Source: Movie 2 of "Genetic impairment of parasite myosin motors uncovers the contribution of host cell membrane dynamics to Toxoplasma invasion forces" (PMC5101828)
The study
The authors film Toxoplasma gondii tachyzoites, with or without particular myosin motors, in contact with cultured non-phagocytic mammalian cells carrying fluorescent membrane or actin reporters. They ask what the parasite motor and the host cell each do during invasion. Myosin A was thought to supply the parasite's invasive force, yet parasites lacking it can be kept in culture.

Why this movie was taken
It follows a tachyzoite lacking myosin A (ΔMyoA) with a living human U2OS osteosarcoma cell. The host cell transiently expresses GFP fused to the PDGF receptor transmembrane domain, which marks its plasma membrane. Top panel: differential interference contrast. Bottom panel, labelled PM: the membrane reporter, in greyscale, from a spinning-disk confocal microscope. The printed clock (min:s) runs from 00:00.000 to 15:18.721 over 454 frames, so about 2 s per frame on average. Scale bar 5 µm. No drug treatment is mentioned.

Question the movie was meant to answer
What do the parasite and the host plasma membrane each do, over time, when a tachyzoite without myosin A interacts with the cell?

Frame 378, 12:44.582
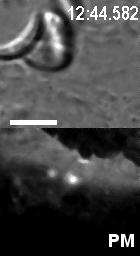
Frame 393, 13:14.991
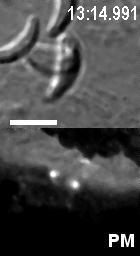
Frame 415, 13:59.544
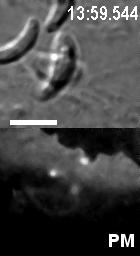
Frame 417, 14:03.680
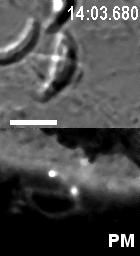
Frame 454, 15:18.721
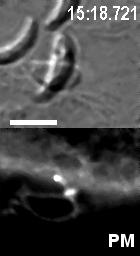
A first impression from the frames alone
A late elastic tether spans from the vacuole to membrane near the surface band, about nine to ten minutes after enclosure. Seen: the smaller bead jumps about 0.9 µm at 12:36 and about 2 µm near 13:27–13:31, returning most of the way each time. At 14:23 a strand joins it to the larger bead. In the last frames the larger bead sits on the vacuole's rear corner and the smaller at the border of the bright surface band, so the strand crosses the darker strip between them. Inference: this could be an unsevered neck or a tubule. Other work has linked parasite twisting to host membrane fission, so weak motor activity might leave the neck uncut; that link is a guess. A tubule pulled by a microtubule motor would also move fast and recoil.

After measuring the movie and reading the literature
Leftover membrane bead darts twice and recoils
In one filmed cell, a bright bead in the leftover host membrane behind a newly wrapped Toxoplasma parasite twice shot out by 1–2 µm and sprang most of the way back, but nothing in the movie shows that a tether joins the new vacuole to the cell surface.

What is missing comes first. No movie here tests whether the vacuole is sealed, what pulls the bead, or how a MyoA-positive parasite behaves over the same time. In the other movies the dart and tether were seen in 0 of 5, of which 2 run long enough to count. The findings are for one cell.

When this tachyzoite is wrapped by host plasma membrane, the sheath closes behind it into a bright neck and tail (frames 120-175). Bright material then stays as one mass at the vacuole's rear corner, and after frame 368 is seen as a large bead at the corner and a smaller one nearer the host surface band. The beads are most simply leftovers of the closing ruffle, not a tether that forms late.

Both darts are real (2 of 2, same bead). It jumps 0.94 µm at frame 374 and about 2.1 µm over 400-401, against a median step of 0.11 µm, and comes most of the way back. The membrane image does not shift and no focus change falls there. At 400 it has a tail; at 401 a faint spot stays at the rest place, with a weak trail. A short tubule drawn out by its tip fits best, at about even odds. Against it, the bead's contrast doubles at 374, the trail is faint on a sloping background, and a third spot nearby later merges with the bead, so vesicles changing places remain possible. The large bead does not follow, so no mechanical link to the vacuole is shown.

The strand is clear in 427-442 but absent in 394-399 and 408-412. It appears at 427 with an abrupt image change, after larger plane switches at 416-418; the separation into beads at 369 also coincides with one. A second continuity measure along the line was mostly negative. Saturation and the bright band hide whether either end is continuous with vacuole or surface.

The paper's Fig. 2c follows this cell to 19:03, where the bright body lies beside the vacuole, apparently with a dark gap, marked as ruffle retraction. It does not describe darts or a strand, or analyse fission. Tubules from macropinosomes and ruffle-derived membrane are known from abstracts.

An unsevered neck is not excluded, but little favours it, and the link to missing parasite twisting is a guess.

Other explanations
1. Unsevered neck linking vacuole to cell surface: about 10-15%. For: B at the rear corner, S at the band border, a strand between them in deeper planes. Against: no resolved continuity at either end; plane-dependent strand; darts do not carry B; at 19:03 in Fig. 2c the bright body appears separated from the rim by a dark gap, though in one plane. No sealing test.
2. Recycling tubules or vesicles pulled from vacuole or remnant along microtubules: about 25%, overlapping the best explanation. For: 1-2 µm excursions in 2-4 s, tail, recoil. Against: no label; S lies 2-3 µm from B and off the rim, so origin from the vacuole is not shown.
3. Separate endosomes/vesicles exchanging places: about 20%. For: a spot remains at the rest site at 401, three spots in 407-408 and 418-425, brightness change of S at 374. Against: comet tail at 400, trail at 401, return to nearly the same site after both darts.
4. Focus, drift or display artefact: under 5% for the darts; likely for the apparent timing of bead separation and strand appearance.
5. Weak motor activity leaving the neck uncut: about 5%, untested.

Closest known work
Nearest paper opened: PMC5101828, the source. Same recording; it reports the bright body as retracted ruffle. Left as new: two darts with recoil of one bead, and persistence of the remnant for about 10 min; n = 1 cell.
By abstract only, not opened: PMC8325962, JIP4 promotes recycling tubules on macropinosomes (no parasite); PMC8203412, premacropinosomes turning into long Rab10 tubules (macrophages, optogenetic Rac1); PMC11839039/PMC12406788, tubular endosomes becoming continuous with the PM. That the kind is 'known' rests on these abstracts and general cell biology.
Opened, no match: PMC7340009; PMC13440885 (only ESCRT budding into the vacuole).
Remembered leads not found by search: Pavlou 2018 on twisting and fission; Suss-Toby 1996 on a fission pore. Leads only.

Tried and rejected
Drift, refocus or duplicated frames as the cause of the darts: rejected. DIC phase shifts were too scattered to use (up to about 2 px at 373-375). Minimum-DoG continuity along the bead line was negative except mainly in 437-442, so it did not show a continuous strand; I judged it depressed by the saturated beads and used cross-profiles. Rim bleaching as a sealing test: not attempted, display rescaled and plane changes. Strand at 14:23 as a dated event: rejected, it coincides with an abrupt image change. Movie 9 rod as a replicate: not accepted, other pole, slow, no surface link visible.

